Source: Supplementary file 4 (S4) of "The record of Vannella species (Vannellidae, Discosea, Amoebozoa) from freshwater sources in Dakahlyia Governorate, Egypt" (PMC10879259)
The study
The authors collected water monthly for a year at the inlets of five water treatment plants on the Damietta branch of the Nile and nearby canals, concentrated it by filtering and centrifuging, and examined living amoebae on slides under coverslips. They describe four kinds of Vannella, numbered sp.1 to sp.4, by their form and locomotion.

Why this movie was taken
It is part of the basic description of Vannella sp.4, showing its locomotive form, the form that moves over a surface. In this genus the cytoplasm is divided into a clear hyaloplasm at the front and a granular granuloplasm. Single-panel phase-contrast view of a live, untreated cell; no stain or fluorescent marker is described, so the yellow-brown colour is not a reporter. The surrounding material is not identified. The black side bands are outside the image. No clock or scale bar is visible in the frames supplied, and the frame interval is not stated; some frames are repeats.

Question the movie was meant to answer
How does this amoeba move over the slide, and what do its outline and cytoplasm look like as it does so?

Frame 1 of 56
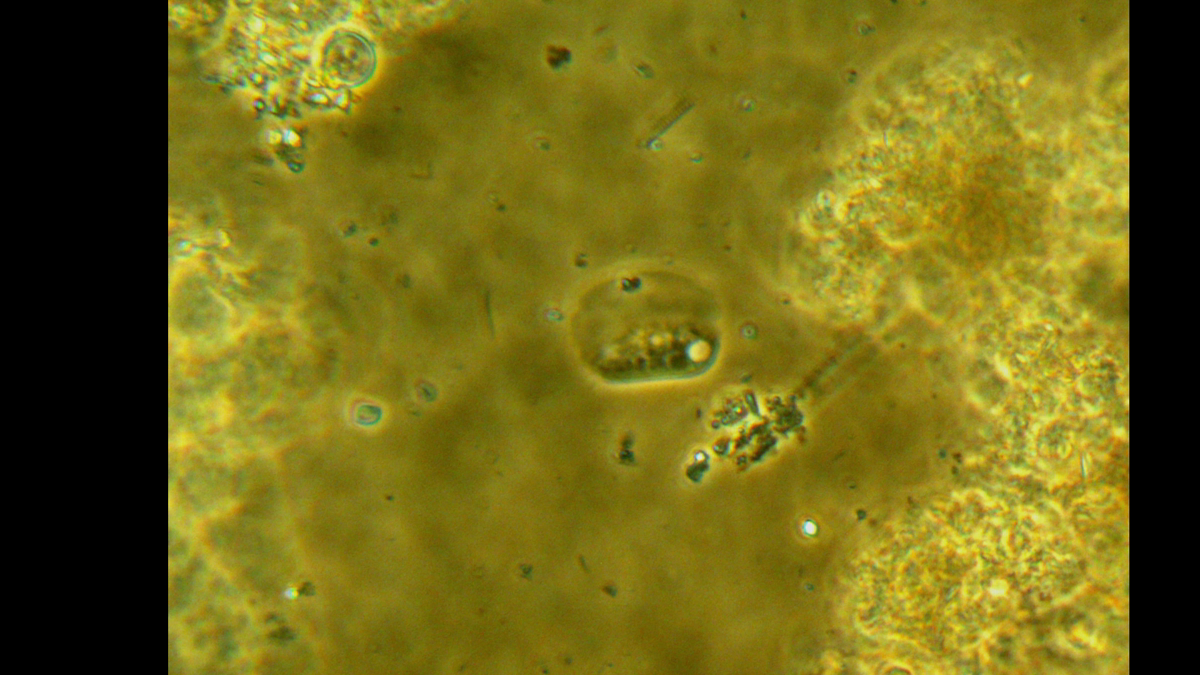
The cell in the clearing between debris clumps is a Vannella amoeba, already polarised in its locomotive form: a flattened, rounded fan with a broad clear front and a granular band packed against a nearly straight rear edge. The clear part is hyaloplasm, a broad sheet that in a stained Vannella held no microtubules (PMC5043310); in amoebae generally actin is concentrated in such frontal regions (PMC11673790). Assembly of actin at its margin, together with adhesion to the glass, is thought to push the front forward, while contraction further back brings the thicker granuloplasm along. That body holds the nucleus, mitochondria and food vacuoles, so it scatters and retards light more than the sheet, hence its dark, mottled look here. The bright sphere at one rear corner may be a contractile vacuole, which would expel the water a freshwater cell gains by osmosis, though a food vacuole or refractile inclusion would look similar.

No finger-like subpseudopodia or trailing filaments are seen, which suggests that the whole front works as one lamella. The outline looks smooth, but grains beside the cell and the thin margin itself are blurred, so fine scallops could be missed. A dark particle overlaps the hyaloplasm near its leading margin; it may lie on, under or in the cell, and its later position could tell which. Polarity predicts travel away from the granular edge, but one still frame cannot show movement. The movie tests whether the cell keeps this division of cytoplasm as it glides.

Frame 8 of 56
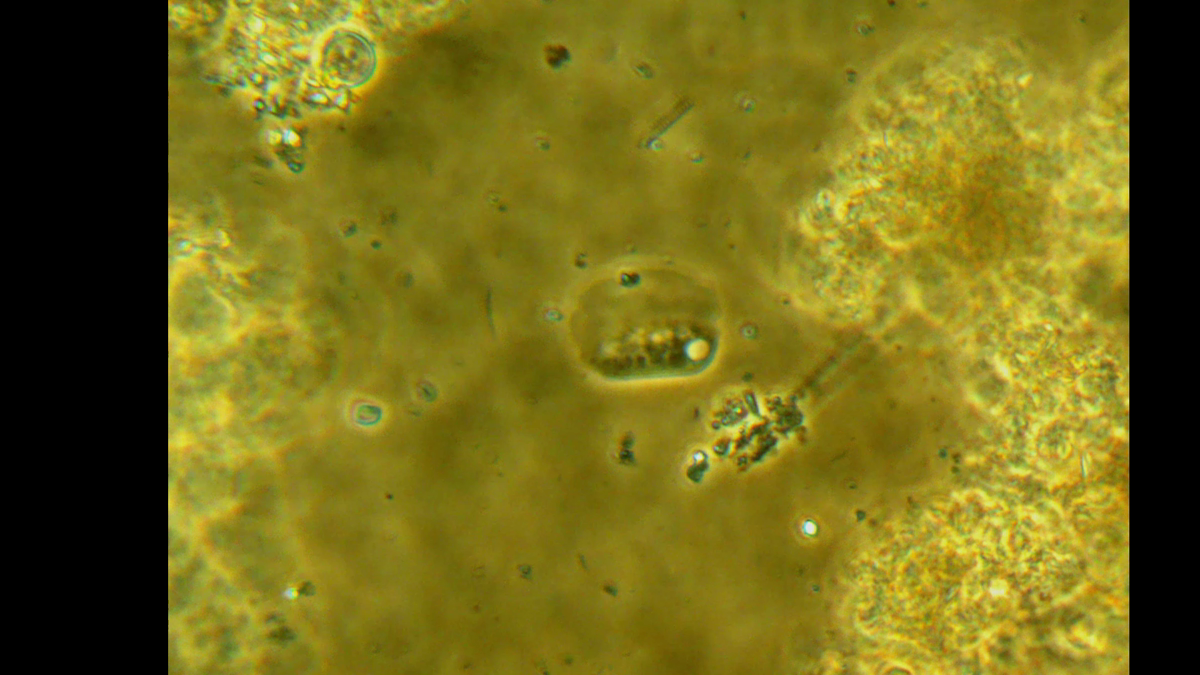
The amoeba has begun to glide in the direction its polarity predicted, with the hyaloplasm leading. The clear front and the straight rear edge have both crept forward by only a few percent of the cell's length, while grains on the glass beside it stayed put, so this is locomotion rather than stage drift. Front and rear advance almost together and the outline is kept, which suggests that protrusion at the front is closely matched by retraction at the back. Probably actin assembles along the whole leading margin as adhesions release behind, though neither is visible here.

The dark particle has moved forward too, keeping about the same distance from the leading margin. That argues against a grain lying loose or fixed on the glass beneath the cell, and favours one stuck to the upper surface, pushed along or held inside. The bright sphere stays at its rear corner with no clear change in size, so its identity as a contractile vacuole remains untested.

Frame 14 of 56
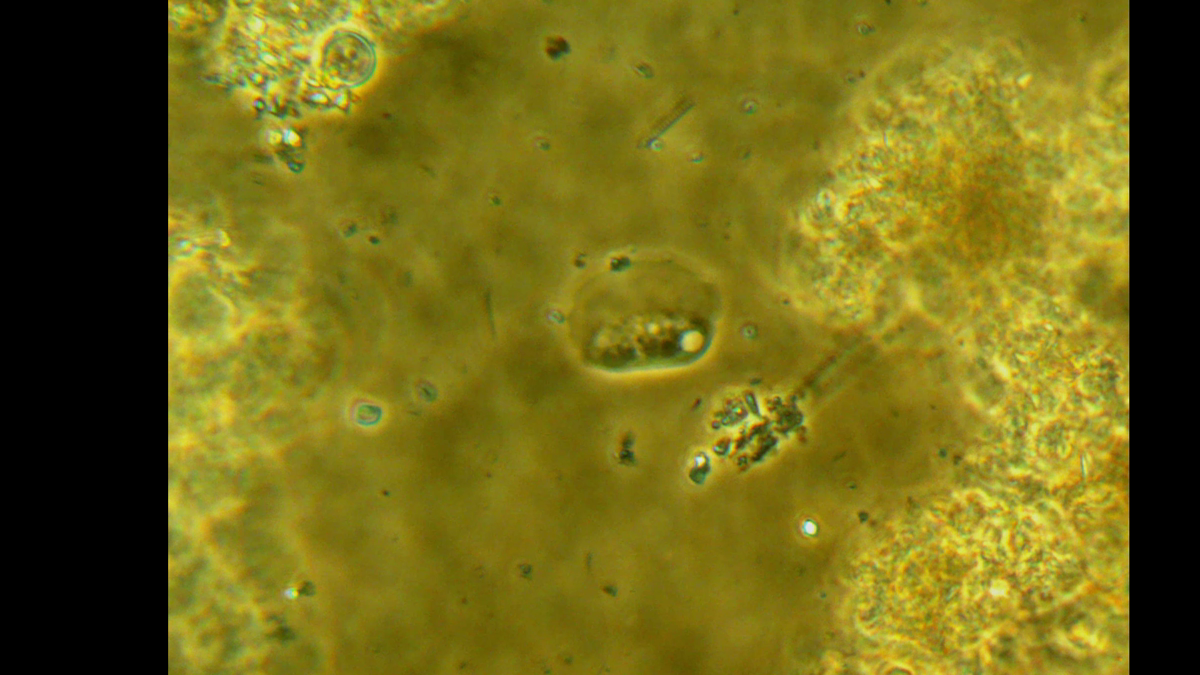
The amoeba keeps gliding toward its clear front, again by only a small fraction of its length, and the hyaloplasm and the granular rear still travel as a unit. The rear edge is now slightly bowed and tilted, with the corner holding the bright sphere drawn up a little further, so retraction is probably not quite even along the back. Uneven release of adhesions or local contraction could do this. The bright and dark bodies in the granuloplasm have changed their arrangement without entering the sheet, which suggests that the organelles shift among themselves while the boundary excluding them holds.

The dark particle has moved forward more than the cell has, and now sits almost at the leading margin, off to one side. Its steady spacing from the margin, noted earlier, has not lasted. Forward transport on the upper surface, reported for particles on some other amoebae, would fit, as would carriage by flow inside the sheet. The sphere shows no clear change in size.

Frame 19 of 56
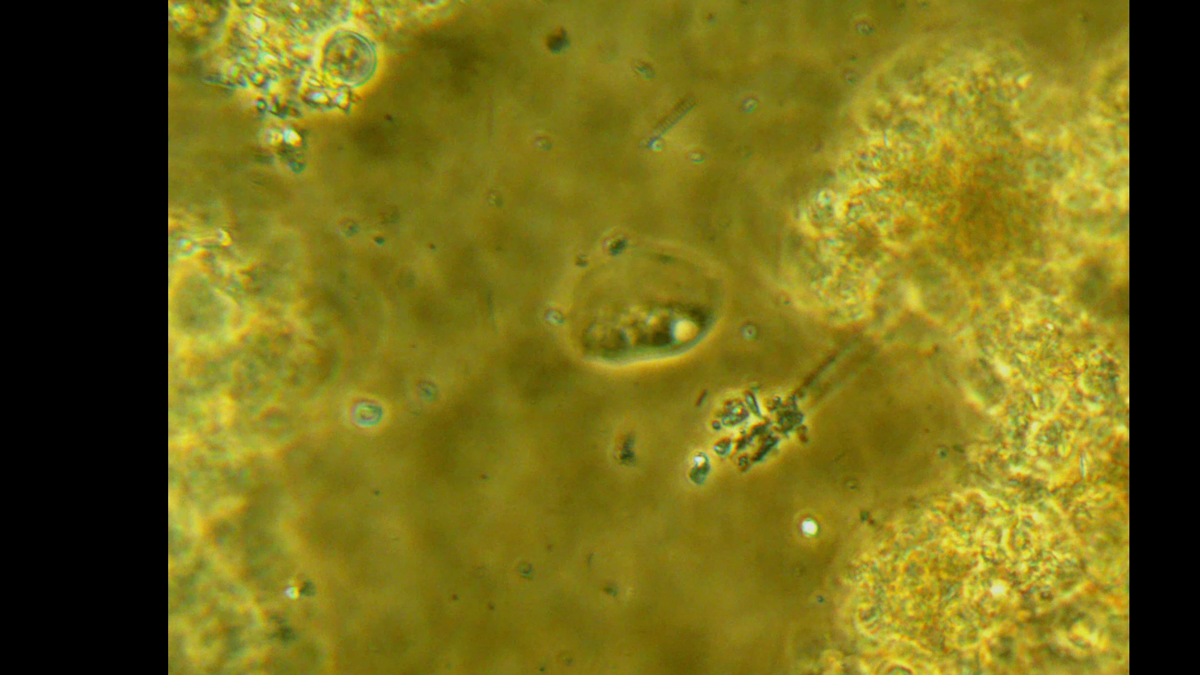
The amoeba keeps gliding front-first, but its rear is now retracting unevenly. The side holding the bright sphere has drawn forward about twice as far as the opposite side, so the back edge, nearly straight at first, slants. Probably adhesions released or cortical contraction pulled harder there. That corner looks rounder too, but the thin margin is too blurred to trace its true shape. If the uneven retraction persists, the cell's axis may swing toward the slower side, but the front has not clearly turned. The granuloplasm tilts with the rear edge and stays out of the hyaloplasm. The sphere has shifted slightly inward from its corner at much the same size, so it shows no sign of emptying.

The dark particle has again outpaced the front and now sits on or just beyond the leading margin, while a smaller grain beside it has stayed put. That makes carriage inside the hyaloplasm less likely. Forward transport on the upper surface to the edge, or pushing by the advancing margin, fits better. Focus has shifted slightly, so changes in granule brightness need not mean rearrangement.

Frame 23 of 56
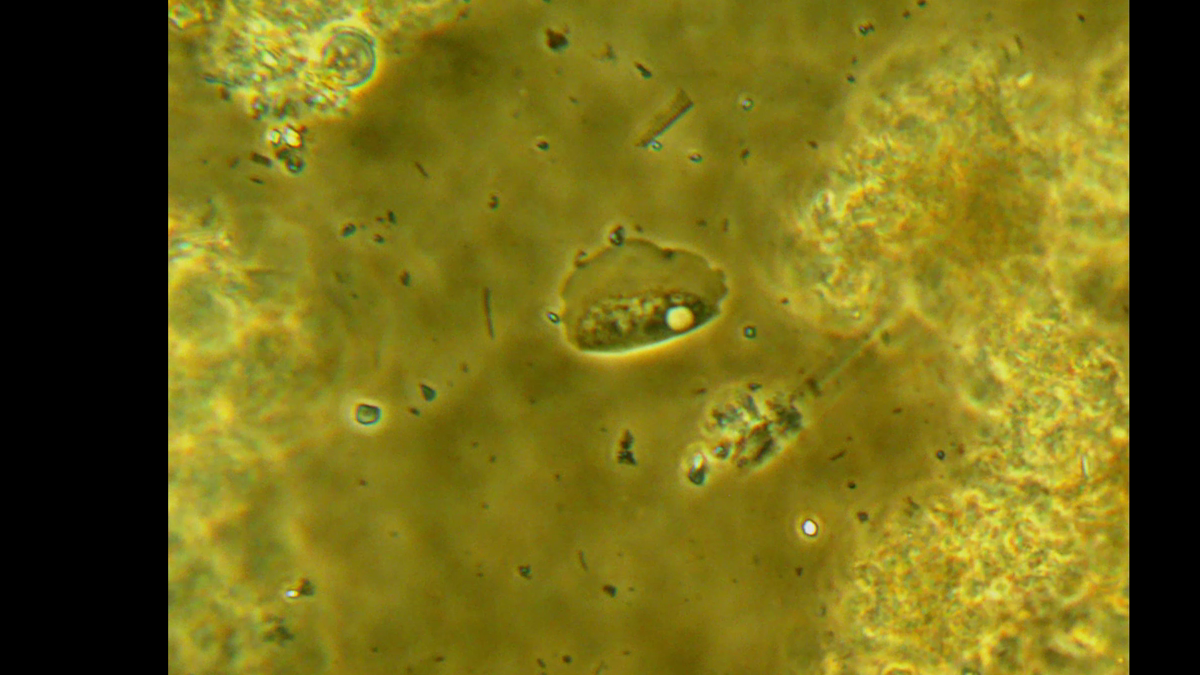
The amoeba continues its front-first glide, and the rear gains slightly more ground than the front, so retraction is probably a little ahead of protrusion. The slant of the back edge persists, with the sphere's side further forward, but the front still has not clearly turned.

Focus now lies near the glass, where surrounding grains are crisp, and the hyaloplasm margin is crisp there too, as expected for a thin sheet spread on the substrate. That margin is shallowly scalloped, with small notches at the front and on the sphere's side, and the rear corner by the sphere is pointed, not rounded. Because the focus changed, these details may have been present before. Actin assembly or adhesion may vary along the edge, or small grains may locally hold it back, but no separate subpseudopodia project.

The dark particle has advanced about as far as the front and stays outside it, near glass level, which favours attachment to or pushing by the margin. The sphere persists without emptying; its slightly larger appearance could be focus rather than filling.

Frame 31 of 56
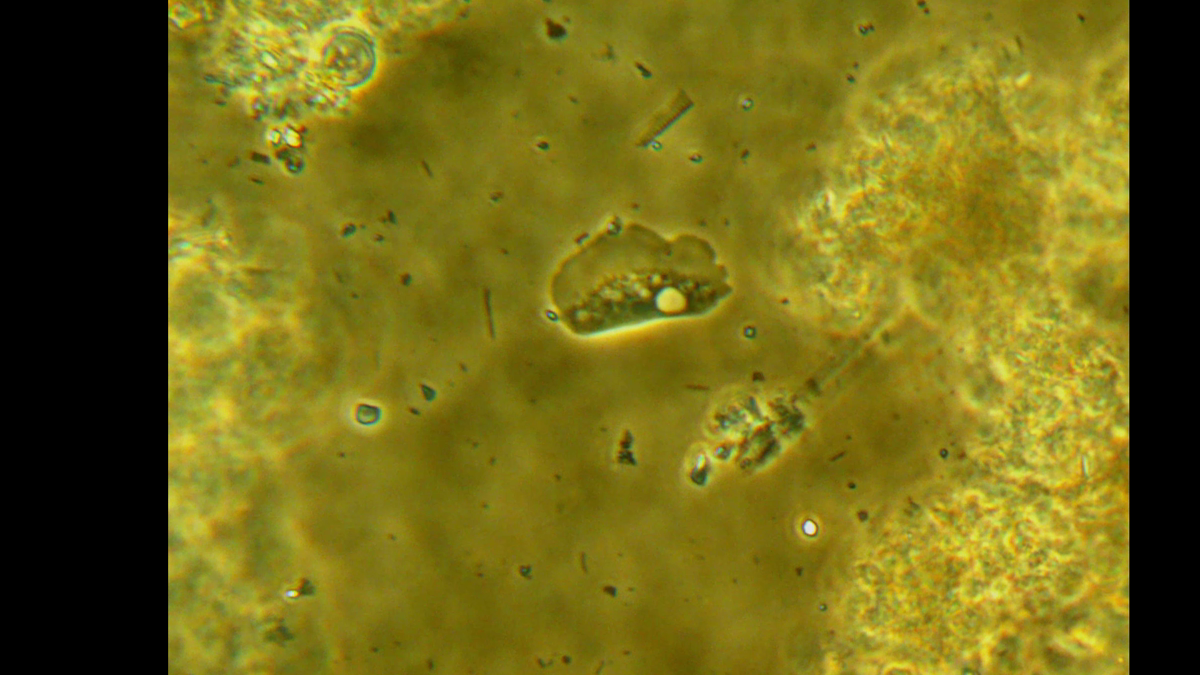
The amoeba is still gliding front-first, but its leading margin now advances unevenly. On the sphere's side the hyaloplasm has pushed out a broad, rounded lobe, while the margin between that lobe and the main front has lagged, deepening the notch there. A small grain beside the notch has stayed put and the notched margin has now just passed it, so a local hold by the grain is possible but no longer needed; weaker local actin assembly could do the same. The lobe stays broad and part of the sheet.

The middle of the rear has gained about twice as much as the sphere's corner, and somewhat more than the slower corner. The back edge has straightened from its bowed form, with only a modest loss of slant, so contraction is probably strongest behind the thick central body. Most of the slower side's gain came late in the interval. The granuloplasm has spread sideways into a thinner crescent and moved forward faster than the front, narrowing the clear band by about a fifth, yet the boundary between them stays sharp.

The sphere has moved inward and then forward. Its projected area has grown by about a sixth while focus held steady, so it is filling or being flattened, and it has not emptied.

The front has caught up with the dark particle, and the neighbouring grain now lies ahead of the margin, consistent with being pushed.

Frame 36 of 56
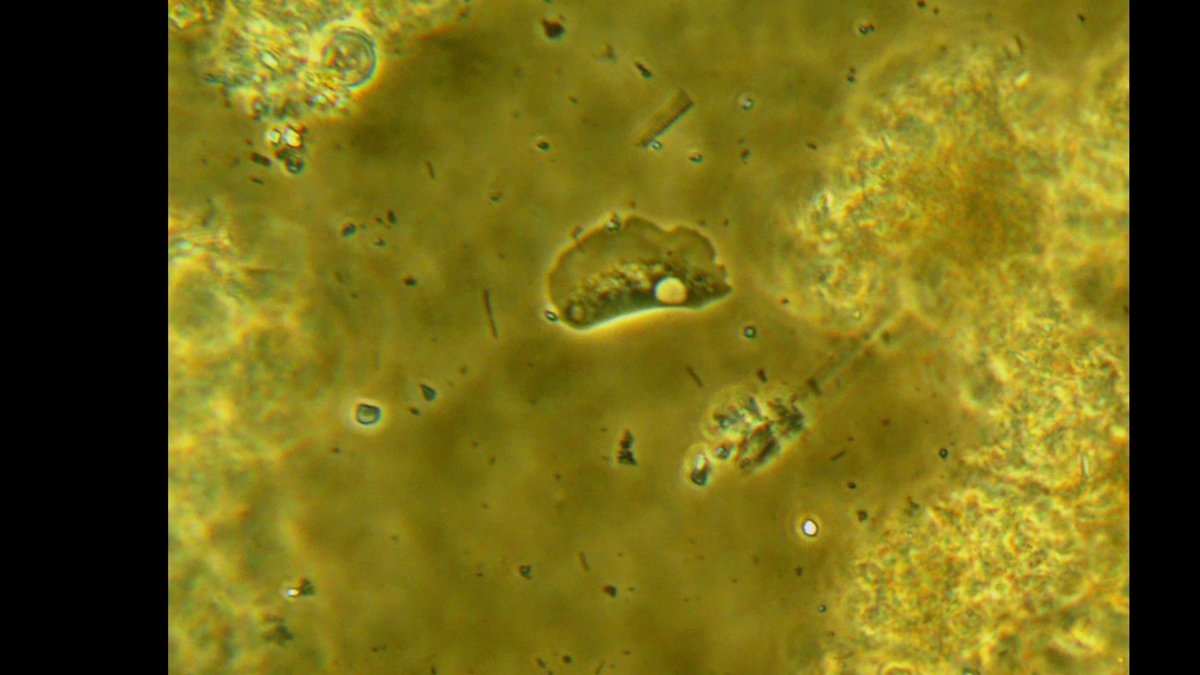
The amoeba is now retracting most strongly in the middle of its rear. That stretch has moved forward clearly while the two rear corners have lagged, the one on the sphere's side hardly moving, so the back edge has become concave. Adhesion probably persists longer at the corners while contraction draws the thick central body forward; tension along the rear cortex could add to the arch. The sphere and the front of the granuloplasm have advanced with this central pull.

The sphere has not emptied; its projected area has grown by another seventh or so, to its largest yet. The cell's own area has not grown with it, so spreading of the whole cell does not explain this. Slow filling would fit a contractile vacuole, but flattening of a soft vacuole by local contraction would look the same from above.

At the front, the lagging margin has caught up and the notch has become shallower, so the lobe is merging back into one broad lamella. The small grain at the notch stayed in place, and the hyaloplasm margin now lies well ahead of it, as if the sheet had spread over a grain on the glass. This further weakens my idea that grains hold the edge back: any hold was temporary, and fluctuating actin assembly fits as well.

The dark particle has barely advanced, but its neighbour has shifted outward with the margin, consistent with pushing.

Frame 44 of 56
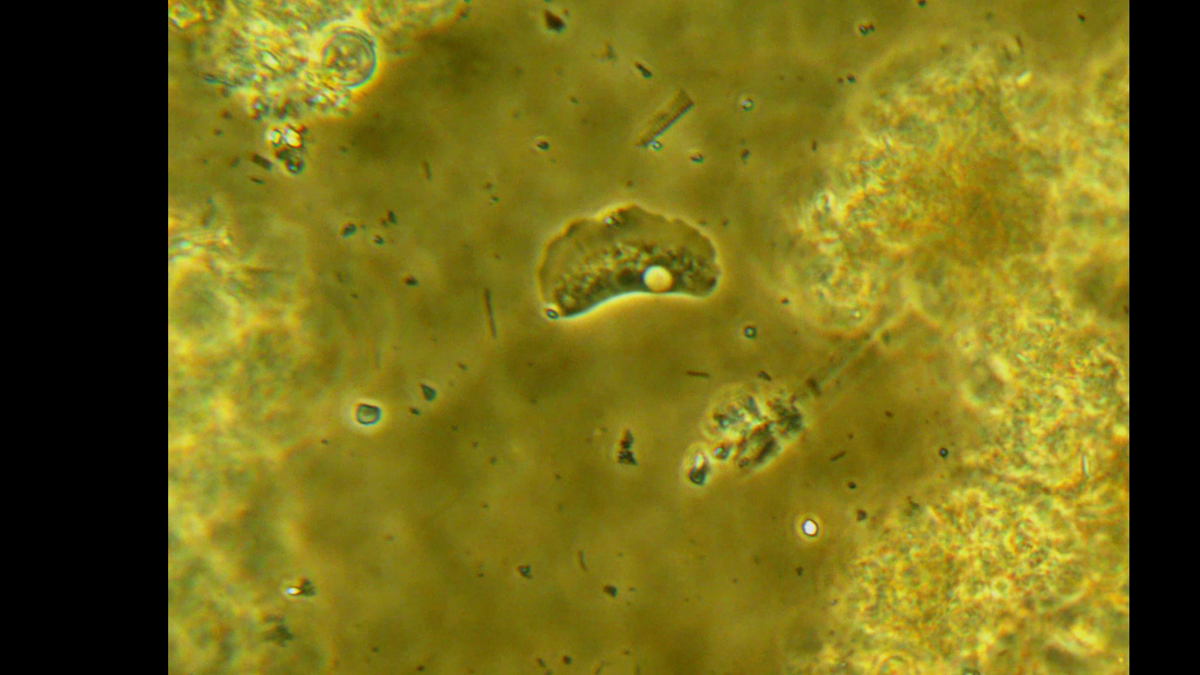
The amoeba has released its lagging rear corner on the sphere's side: the pointed tip persisted at first, then retracted and rounded off late in the interval. This supports lingering adhesion there, followed by detachment and recoil of the cortex. The middle of the rear has advanced more than the front, deepening its concavity and bending the granuloplasm into a crescent. The opposite corner has moved forward and outward, and with the whole cell shifting that way, its path now runs obliquely toward the once slower side.

The sphere briefly became oval and slightly two-lobed, then rounded up with about a fifth less projected area, as the corner let go. That suggests a soft, fluid-filled vacuole squeezed while the rear was stretched between its corners, rather than a rigid inclusion; fusion with a smaller vacuole could also give two lobes. The shrinkage may be relief of that squeeze or partial discharge, but the sphere did not empty.

The lobe has merged into one broad, scalloped lamella. Its margin has reached past the dark particle, which now overlaps the hyaloplasm and has hardly moved. The neighbouring grain lost contrast as the margin reached it and can no longer be followed outside the cell. Steady pushing now looks less likely; the sheet may pass over or under them.

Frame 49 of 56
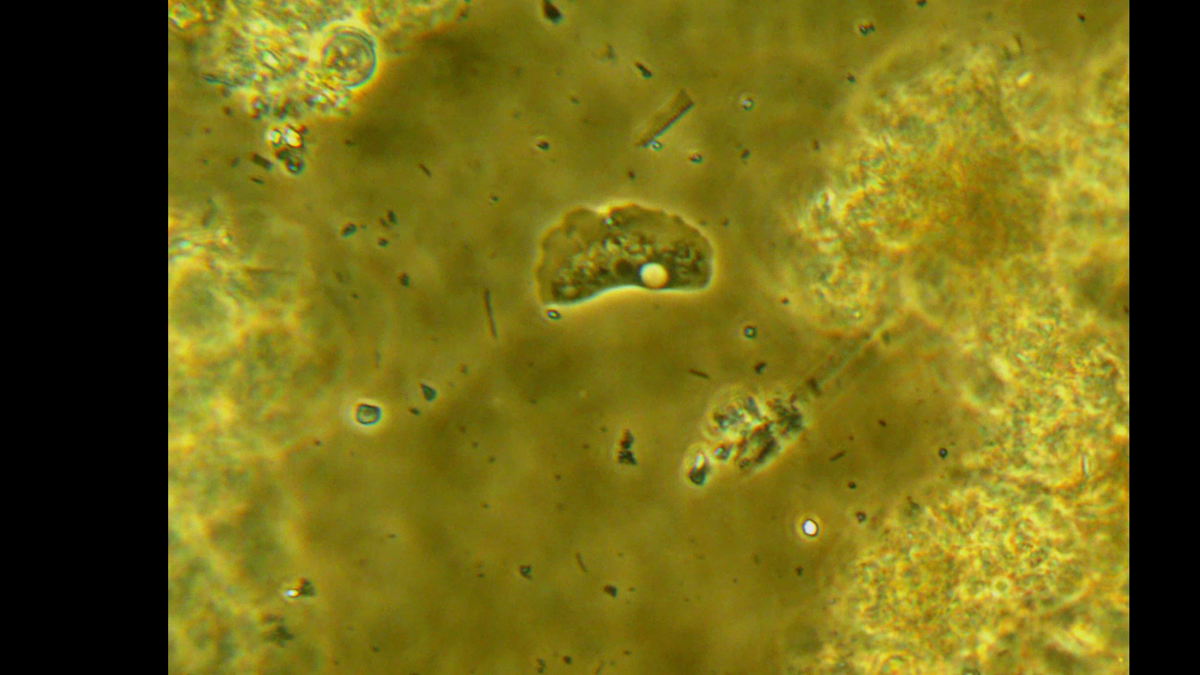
The amoeba is now shortening from front to back: its rear still draws forward while the middle of the leading margin has almost stalled. Both rear corners have gained more ground than the middle, so the rear concavity is shallower, probably because adhesions at the corners have released. A grain touching the corner on the once slower side stayed in place as the cell withdrew from it, so it was lying on the glass.

The granuloplasm has moved forward and spread, most of all toward the once slower side, and the clear band at the middle of the front has narrowed by about a tenth. This continues a narrowing under way since the cell came into sharp focus. Focus is steady here, so the granules really do take up more of the sheet. Contraction at the rear probably moves cytoplasm forward faster than actin assembly extends the margin, so the boundary between the two zones shifts within the sheet.

The front shoulder on the once slower side has bulged outward, leaving a notch beside the stationary front grain. Uneven protrusion continues in that direction. The sphere moves with the body, slightly smaller than before and without emptying.

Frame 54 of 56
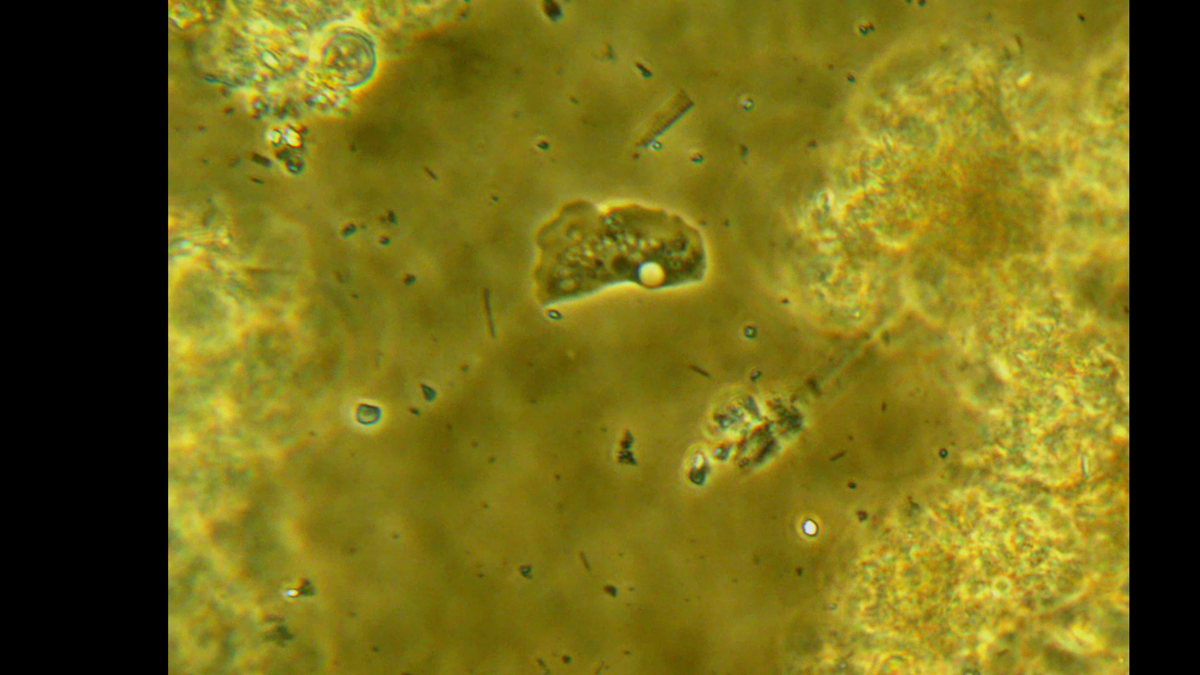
The amoeba is now redirecting its protrusion: the front shoulder on the once slower side pushes out as a broad, rounded lobe, while the middle of the leading margin stays stalled and the flank on the sphere's side draws inward. The cell body shifts slightly toward the lobe, so the oblique course continues, though a completed turn is not shown. Probably actin assembly is strongest in the lobe, and contraction or release of adhesions on the opposite flank supplies cytoplasm and membrane to it. Granules and a small ring-shaped body now lie beneath the lobe, behind a narrow clear rim. The ring lies near where the neighbouring grain was overrun, so it could be that grain or a new food vacuole, but its origin was not followed.

The notch beside the front grain has deepened as its neighbouring margin advanced. A local hold on the edge would fit, but the earlier notch outlasted contact with its grain, so uneven actin assembly is at least as likely.

The rear corner on the sphere's side gains more ground than the opposite one, so the back edge slants again, as it did earlier. The sphere now sits against the rear cortex, which bows slightly around it. It has shrunk a little further, to about 30% below its largest projected area, gradually and without emptying; its contractile function remains untested.

